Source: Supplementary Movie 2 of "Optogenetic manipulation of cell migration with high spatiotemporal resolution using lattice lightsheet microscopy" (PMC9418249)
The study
The authors adapt a lattice lightsheet microscope so that a positionable Bessel beam can stimulate light-sensitive proteins in chosen parts of living cultured cells, while the lattice lightsheet records the cells in 3D.

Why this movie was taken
It belongs to the tests of the stimulation beam. Human U2OS osteosarcoma cells express CRY2olig, a light-sensitive cryptochrome 2 variant used as a clustering probe, fused to the red fluorescent protein mRuby3 (shown in grey; gathered molecules would appear as bright spots). Four panels show different cells, each labelled with its stimulation wavelength: 405 nm (top left), 445 nm (top right), 488 nm (bottom left), 514 nm (bottom right). Stimulation power is 1 nW; the label NAp64nap56 matches beam apertures of 0.64 and 0.56. Imaging uses 561 nm light. Each frame is a maximum intensity projection of a volume, one every 3 s, from 0 to 180 s. Stimulation starts at stack 20 (60 s); earlier frames are unstimulated controls. No scale bar is shown.

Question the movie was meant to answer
Does the distribution of CRY2olig-mRuby3 change with stimulation at each wavelength, and if so when, where and how much?

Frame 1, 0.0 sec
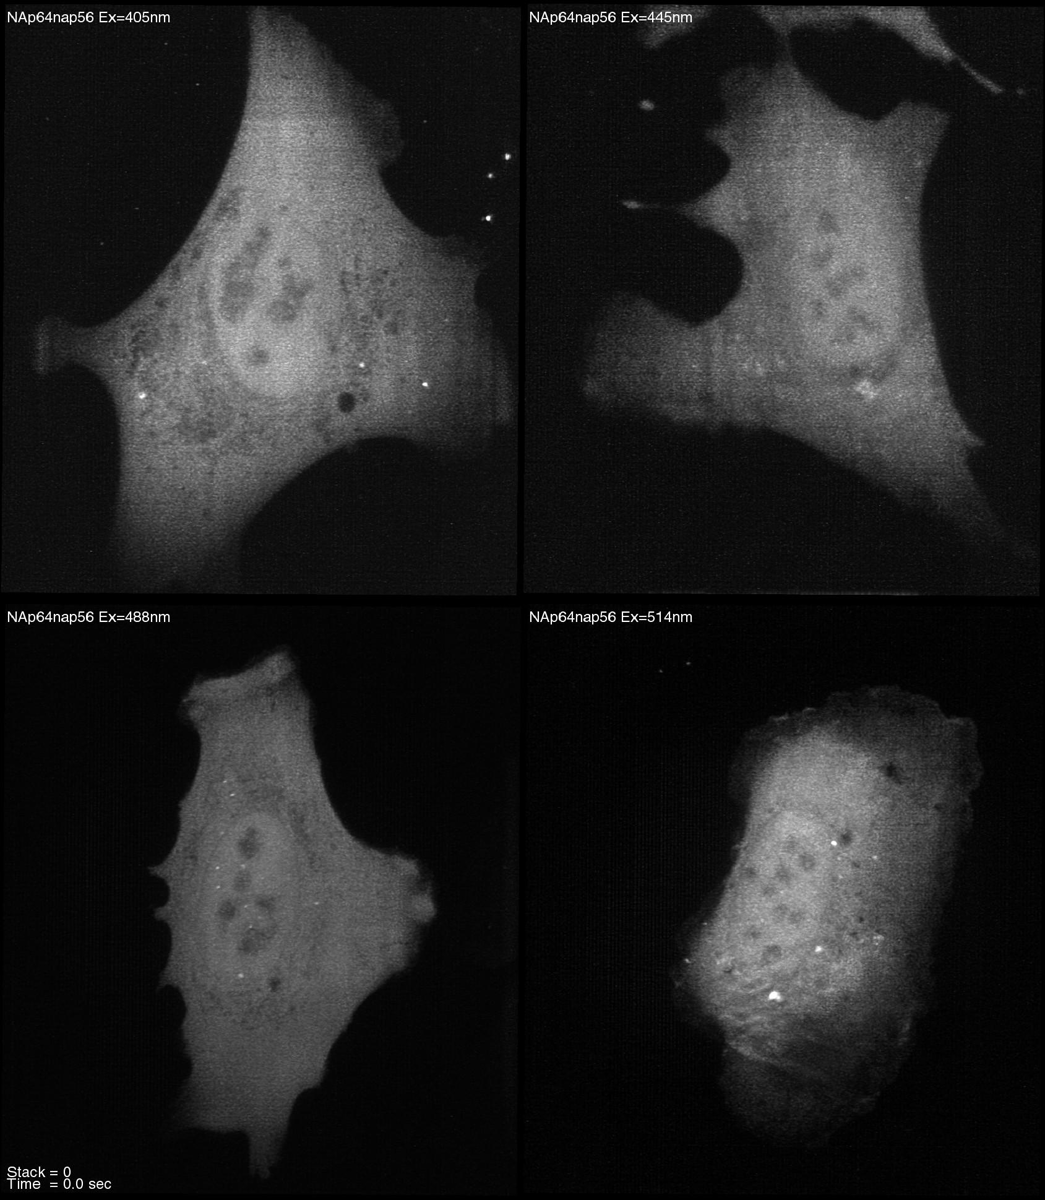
Each of these U2OS cells carries a light-triggered assembly system. CRY2olig binds a flavin (FAD) that absorbs blue light; in other work, photoexcitation changes the protein's shape so that molecules stick to one another and form clusters within seconds to minutes, which come apart slowly in the dark. The flavin absorbs best near 450 nm and only weakly beyond about 500 nm, so the four wavelengths test how well each can drive clustering. The 561 nm light that excites mRuby3 should barely activate it.

Now, before stimulation, CRY2olig-mRuby3 is mostly dispersed: a smooth haze fills cytoplasm and nucleus in all four cells, as expected of a mainly unclustered, soluble protein. It is depleted from the nucleoli, the dark patches inside each nucleus, and from small cytoplasmic holes that are probably vesicles or other organelles; the larger round void in the 405 nm cell may be a vacuole or lipid droplet.

A few bright spots already exist, most noticeably in the 514 nm cell, which also has fibrous streaks at one end. The spots could be old aggregates, lysosomal mRuby3 or clusters from stray light, and they form the baseline against which new clusters must be judged.

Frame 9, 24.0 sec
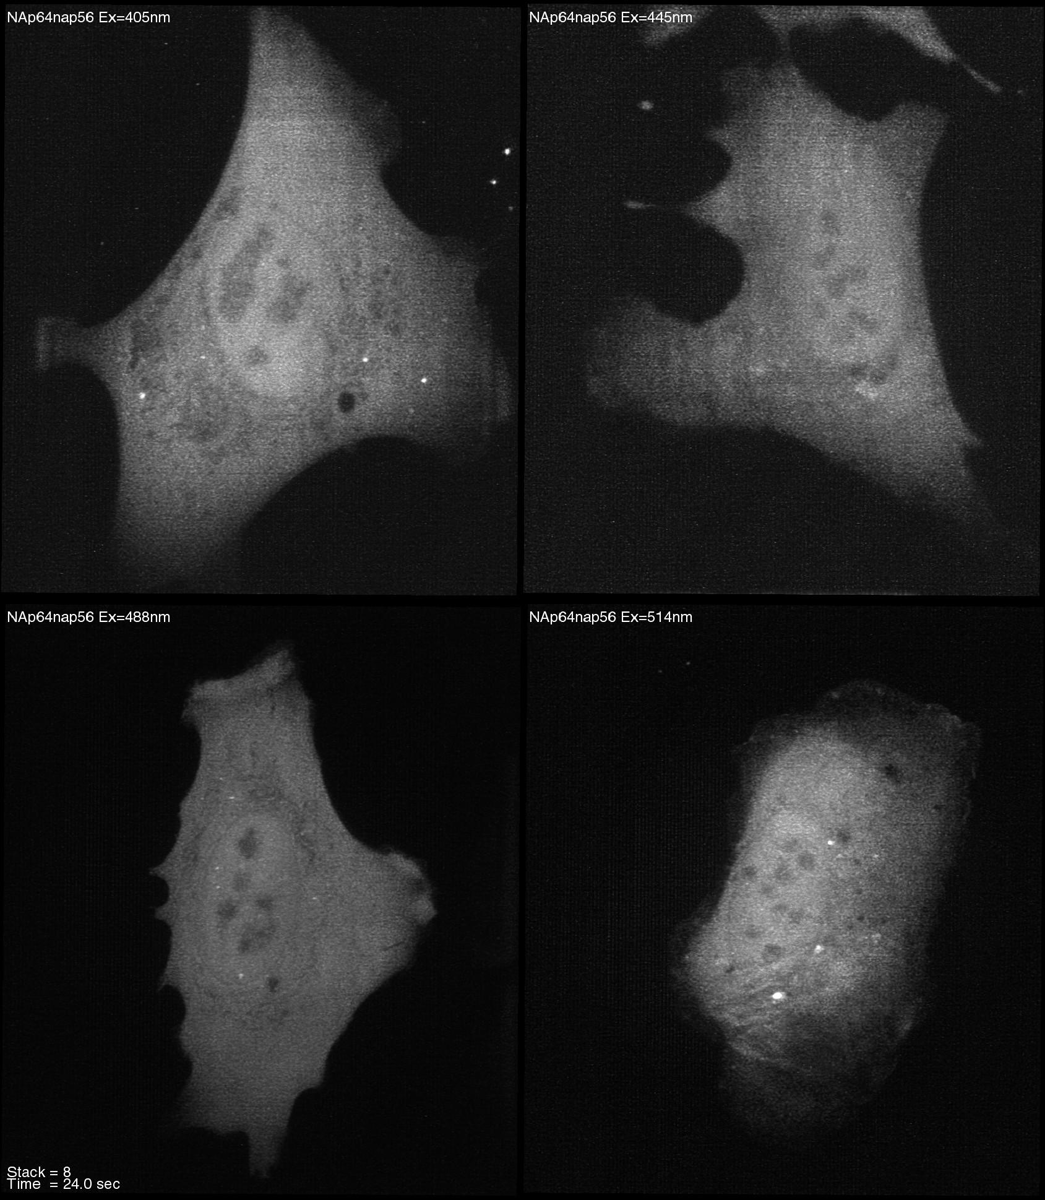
CRY2olig-mRuby3 stays dispersed in all four cells, so repeated 561 nm imaging has not triggered visible clustering over these first 24 s. The haze in cytoplasm and nucleus remains smooth, the nucleoli stay depleted, and no new population of bright spots appears. This fits a flavin that hardly absorbs at 561 nm, and makes ongoing activation by stray light less likely, though clusters too small to resolve could still be forming.

Most of the pre-existing spots persist, with only small shifts in the 405 nm and 514 nm cells. They are probably stable aggregates or vesicle-bound protein jostled within the cytoplasm. The haze keeps nearly the same brightness in every cell, within about 3%, so no free protein is visibly being drawn away; because the empty background rises over the same frames, a few per cent of mRuby3 photobleaching could still be hidden.

The thin margin of the 514 nm cell changes outline slightly, probably through actin-driven ruffling, showing that some cell-edge movement occurs without stimulation.

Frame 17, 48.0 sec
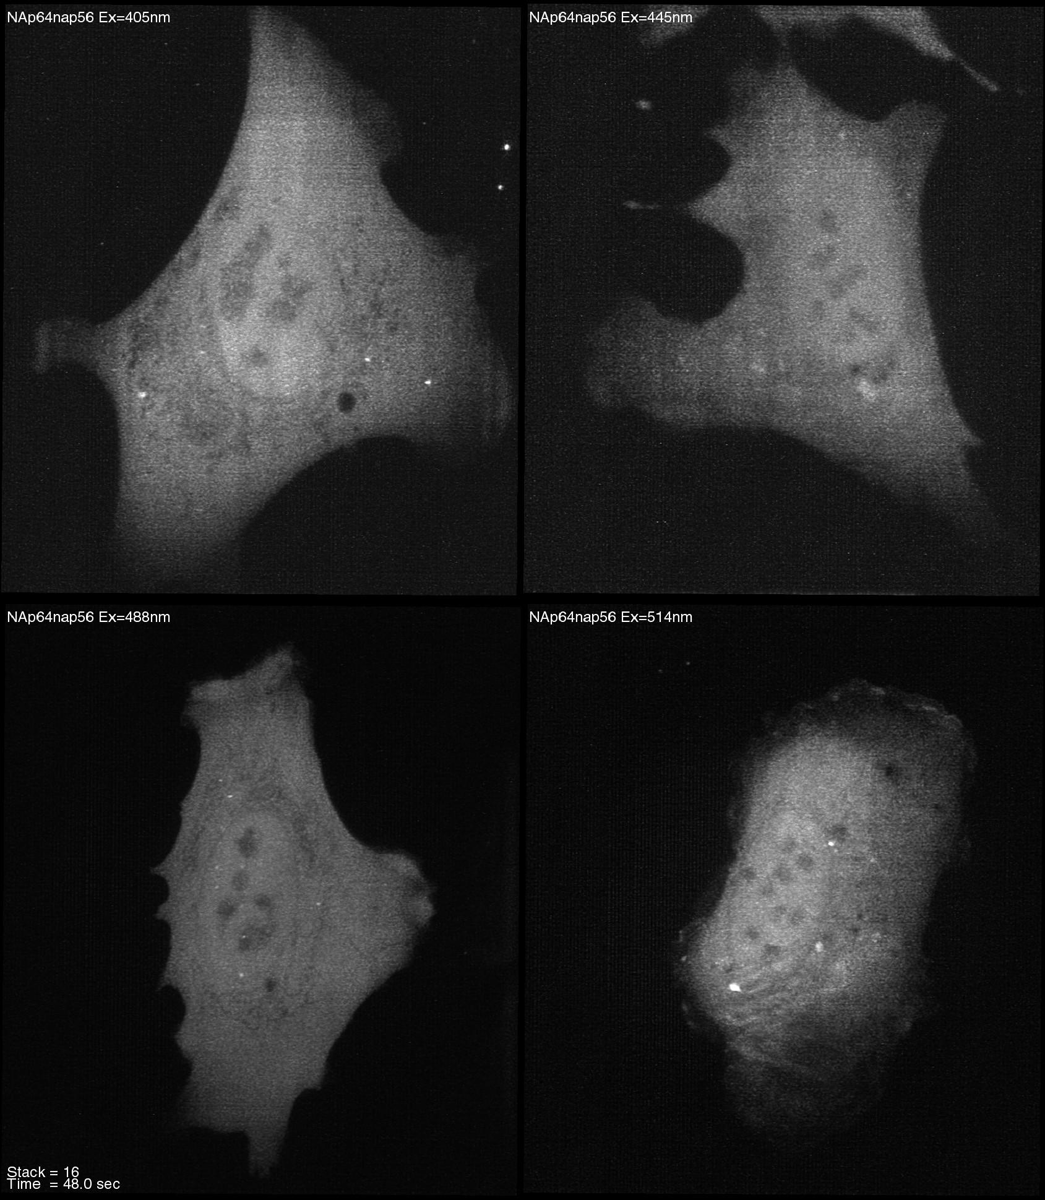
CRY2olig-mRuby3 remains dispersed in all four cells at 48 s, still before stimulation. Cytoplasm and nucleus keep their haze, the nucleoli stay depleted, and no new set of spots appears. Repeated 561 nm imaging alone has therefore not driven resolvable clustering, giving each cell a stable baseline.

One pre-existing spot in the 514 nm cell does move: the brightest one, near the fibrous streaks, travels toward the nearby cell edge, mostly between about 27 and 39 s, then slows almost to a stop. Its neighbours barely shift. A run and pause like this suggests a vesicle carried by a motor along a microtubule, perhaps a lysosome or endosome holding mRuby3, so passive jostling, which I proposed earlier, is less likely for this spot. It also means a spot in a new place need not be a new cluster.

The thin margins of the 514 nm cell keep changing shape, with brighter folds along the rim, probably actin-driven ruffles that thicken the cytoplasm locally.

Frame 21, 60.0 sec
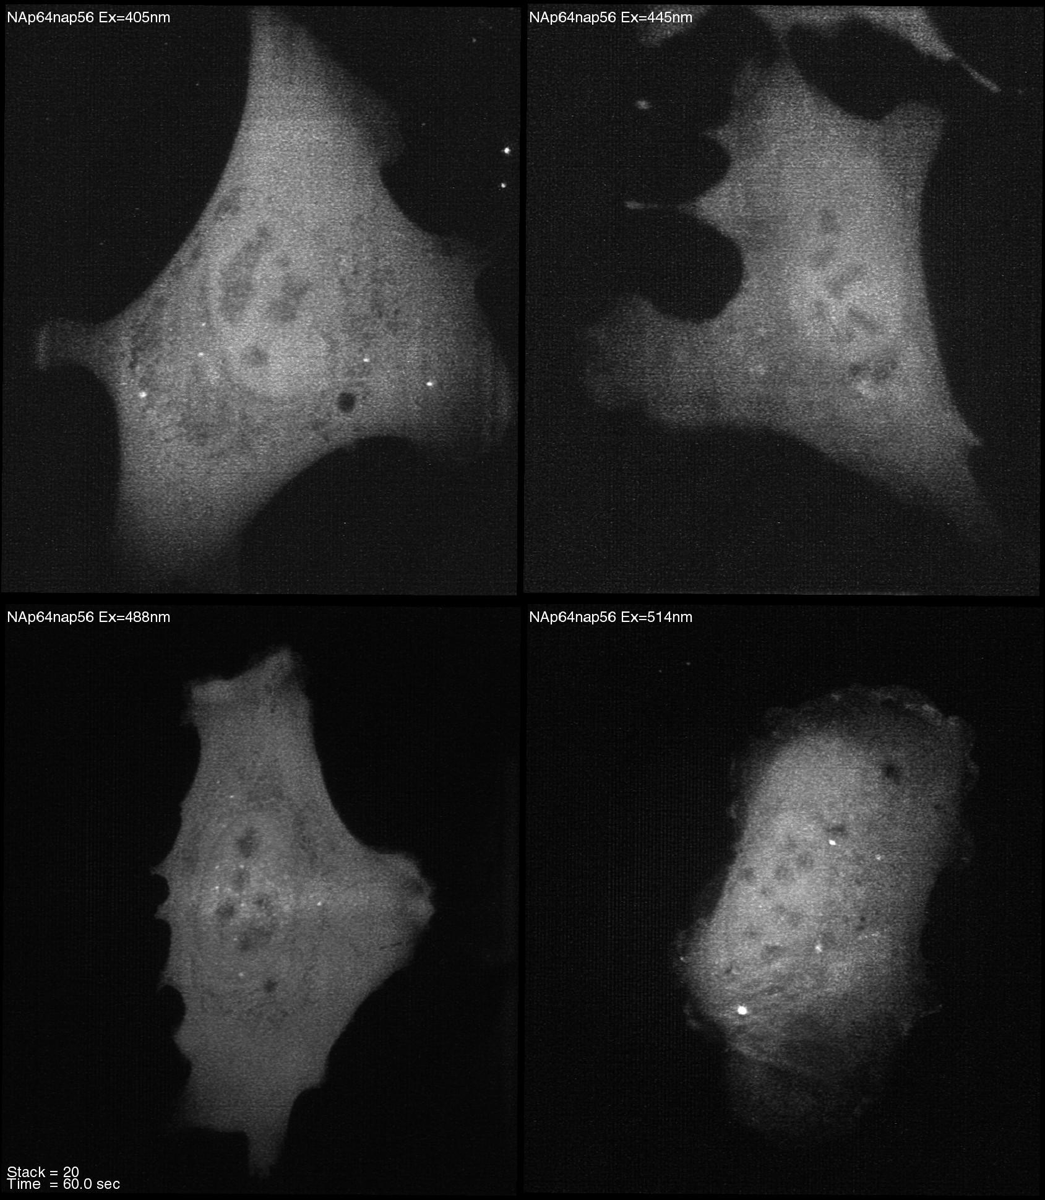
CRY2olig now appears to be starting to assemble where light reaches it. In the 488 nm cell, fine grains have appeared in and over the nucleus, around the nucleoli, at the first stimulated time point. The few spots already there at 57 s persist, but the grains between them are new. A photoexcited flavin that makes diffusing neighbours stick together would produce this within seconds. The projection cannot tell nuclear clusters from cytoplasmic ones above or below. A diffuse band also brightens by about a fifth from the nucleus toward the nearby bulge; the beam exciting mRuby3 directly could explain the band, but less easily the new grains.

The 445 nm cell responds more faintly: the nuclear region around the nucleoli becomes about 15% brighter and slightly grainy, possibly early clustering. The 514 nm cell brightens by up to about 10% across the level of its nucleus but stays smooth, which fits light reaching the cell without visible assembly. The 405 nm cell does not change. One time point cannot rank the wavelengths, since expression and beam position may differ.

The brightest pre-existing spot in the 514 nm cell has set off again since 48 s, in a new direction roughly at right angles to its first run. Its pause was therefore temporary, and switching tracks is what a motor-carried vesicle could do.

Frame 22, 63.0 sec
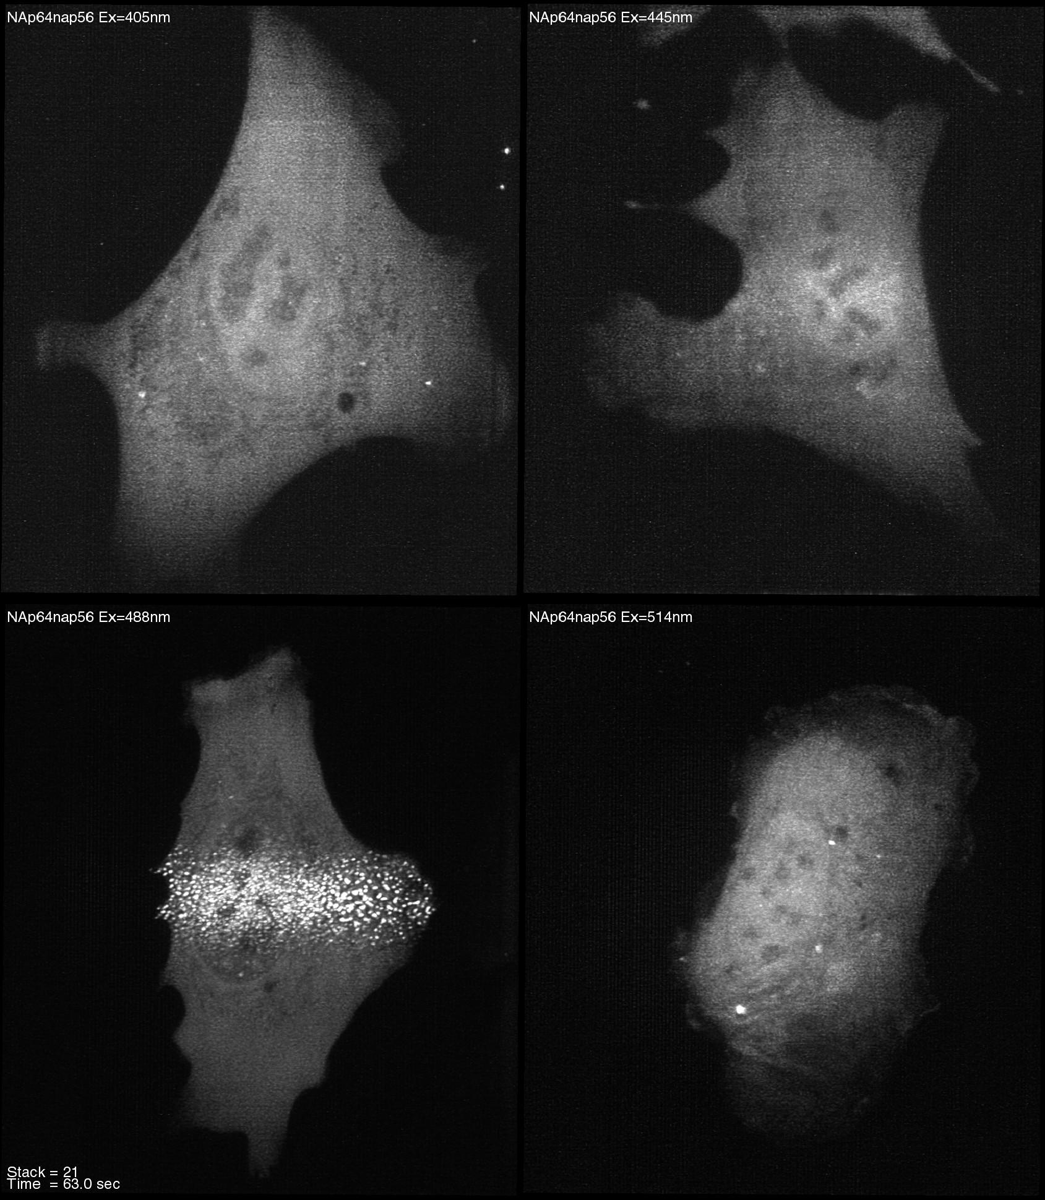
In the 488 nm cell, CRY2olig has assembled massively within 3 s: the sparse grains of 60 s have become hundreds of bright clusters filling a band across the cell, through the nuclear region and out to the bulge. The faint band at 60 s was therefore probably early assembly at least in part, not just beam-excited mRuby3.

The band's fairly sharp edges suggest that activated molecules are captured by neighbours before they diffuse far. Clusters are coarser and better separated in the bulge, finer and denser over the nucleus, perhaps because chromatin limits merging or because the projection overlays more layers there. Outside the band the haze dims, and the rest of the nucleus now looks darker than its rim, consistent with unactivated protein diffusing in and being trapped.

The 445 nm cell brightens in a softer, slightly grainy band across its nucleus, suggesting weaker or earlier clustering. The 405 nm and 514 nm cells remain dispersed.

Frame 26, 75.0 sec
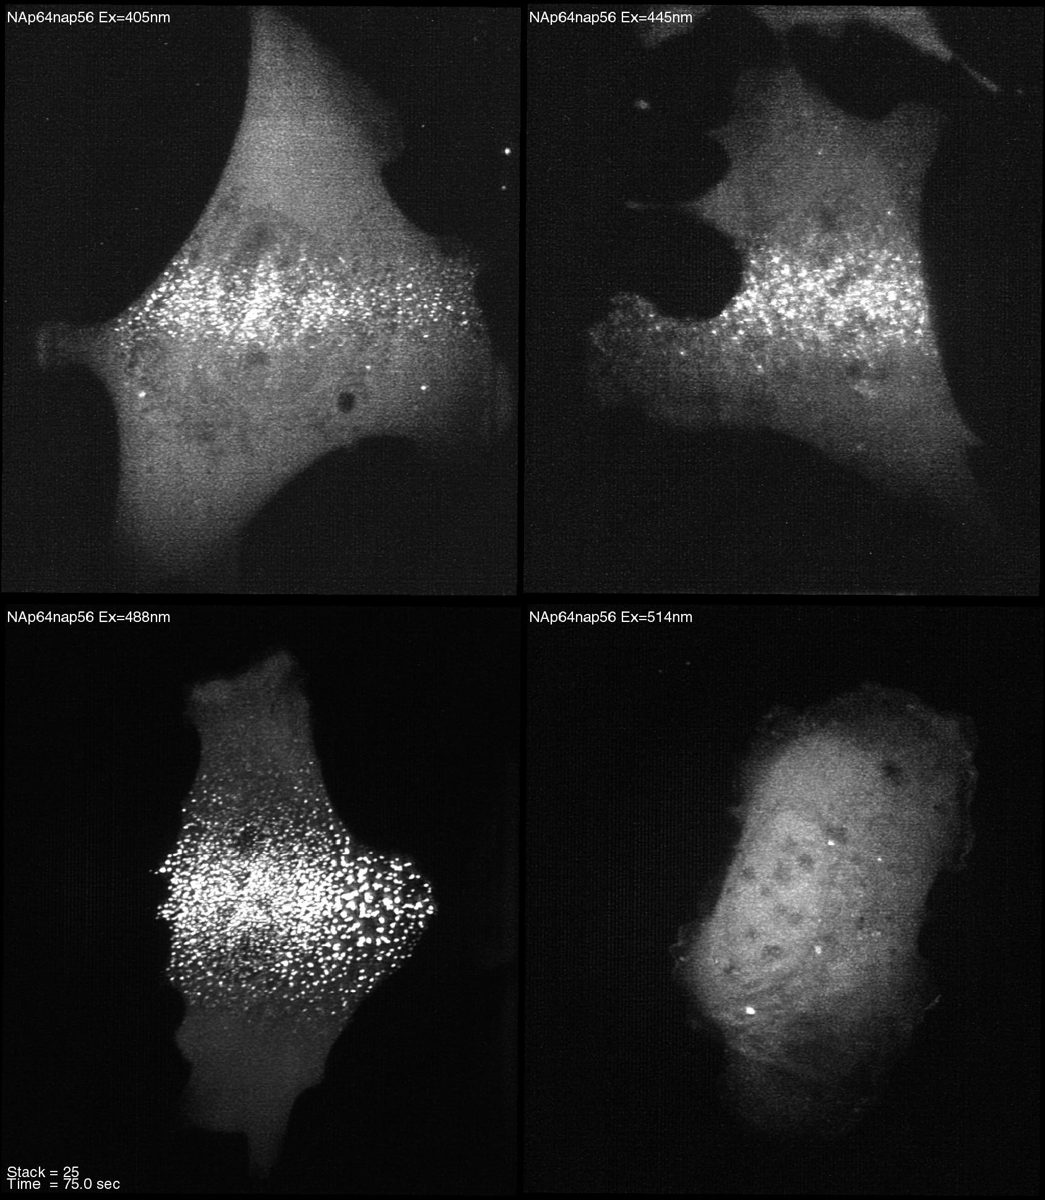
CRY2olig is now clustering in three of the four cells, in a band across each. In the 405 nm cell, spots appear first over the nucleus at 66 s and span the cell by 75 s. In the 445 nm cell, too, grain came to the nuclear region before the neighbouring cytoplasm, and it now sharpens into distinct clusters, confirming early assembly. The nucleus may lead because its protein pool is deeper or denser, which would also make grain easier to see, or because CRY2olig tends to collect at speckle-like nuclear sites straight after light exposure, as in HeLa cells (PMC5482817). In the 405 nm cell, the nucleus beyond the band darkens against the cytoplasm, as if its free protein diffuses in and is trapped while the nuclear envelope slows replacement.

In the 488 nm cell, clusters in the bulge become fewer and larger, probably by recruitment and merging, while smaller ones form progressively farther out and the end haze dims by about 40%. My "captured before they diffuse far" therefore holds only early on: activated molecules probably escape, though weak beam flanks could also add dose.

The 514 nm cell forms no new clusters, consistent with weak flavin absorption, but its nuclear haze is now about 10% brighter than before stimulation; beam effects on mRuby3 or assemblies too small to resolve could cause this. That 488 nm leads despite the flavin's 450 nm peak suggests differences in expression or delivered light.

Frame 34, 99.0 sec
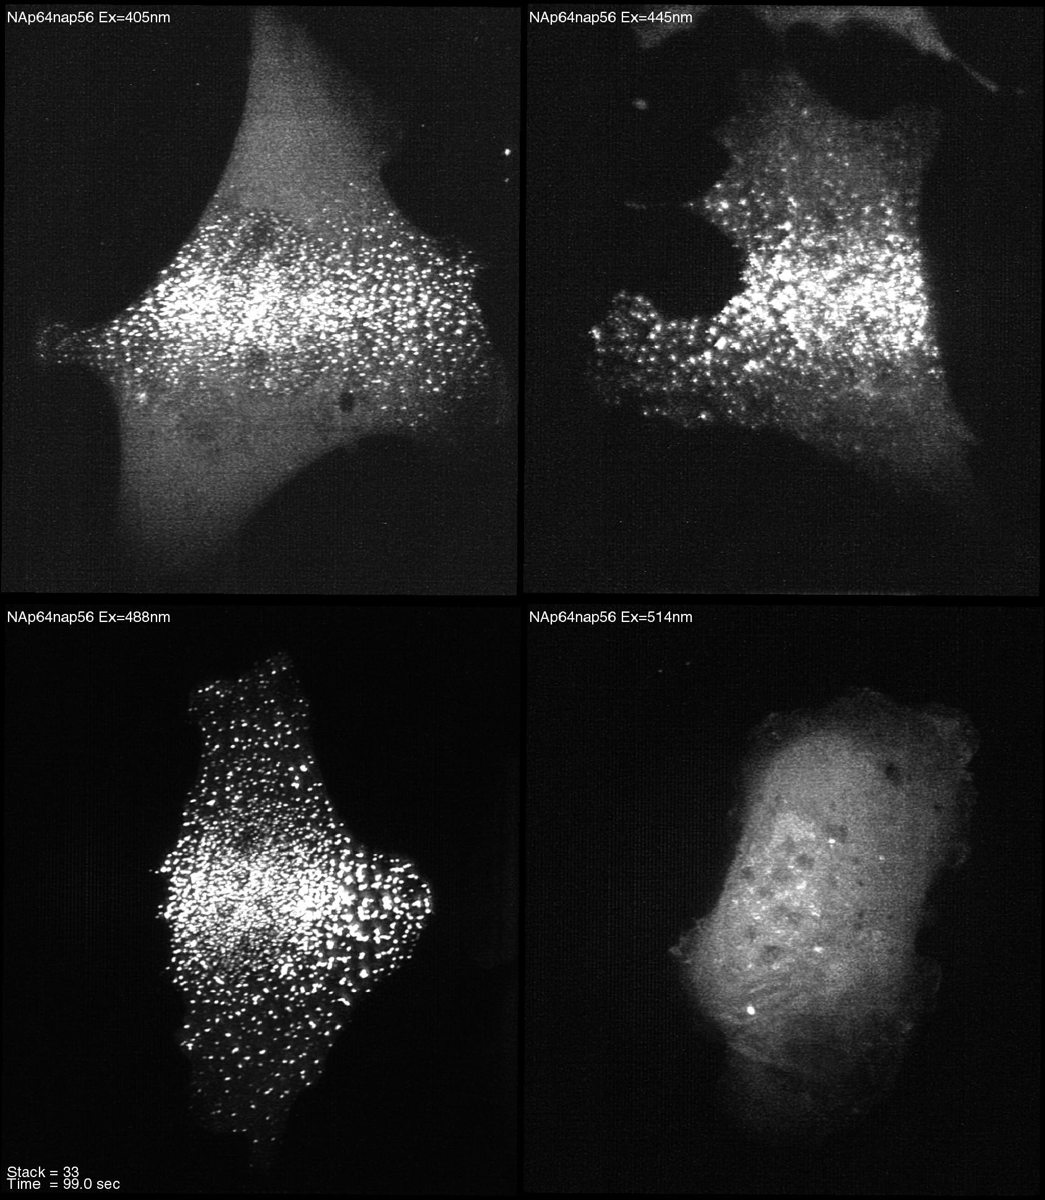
CRY2olig assembly now spreads well beyond the stimulated band, and its extent differs between cells. In the 488 nm cell, clusters appear progressively farther out until they reach both tips by about 90 s, and the haze there almost vanishes as free protein is used up. The activated state outlasts the light by minutes in other work, so molecules probably diffuse out still sticky and nucleate clusters as they go; accumulated dose from weak beam flanks remains possible. The sparse, separate clusters at the tips fit fewer activated molecules arriving there. In the bulge, growing clusters are separated by dark, depleted gaps.

The 405 nm band widens steadily but leaves both cell ends dispersed. In the 445 nm cell, clusters coarsen and fill the side lobe, with sparser ones toward one end.

The 514 nm cell now responds: fine bright grains gather around the nucleoli while its cytoplasm stays mostly smooth. Weak absorption therefore probably delays clustering rather than preventing it.

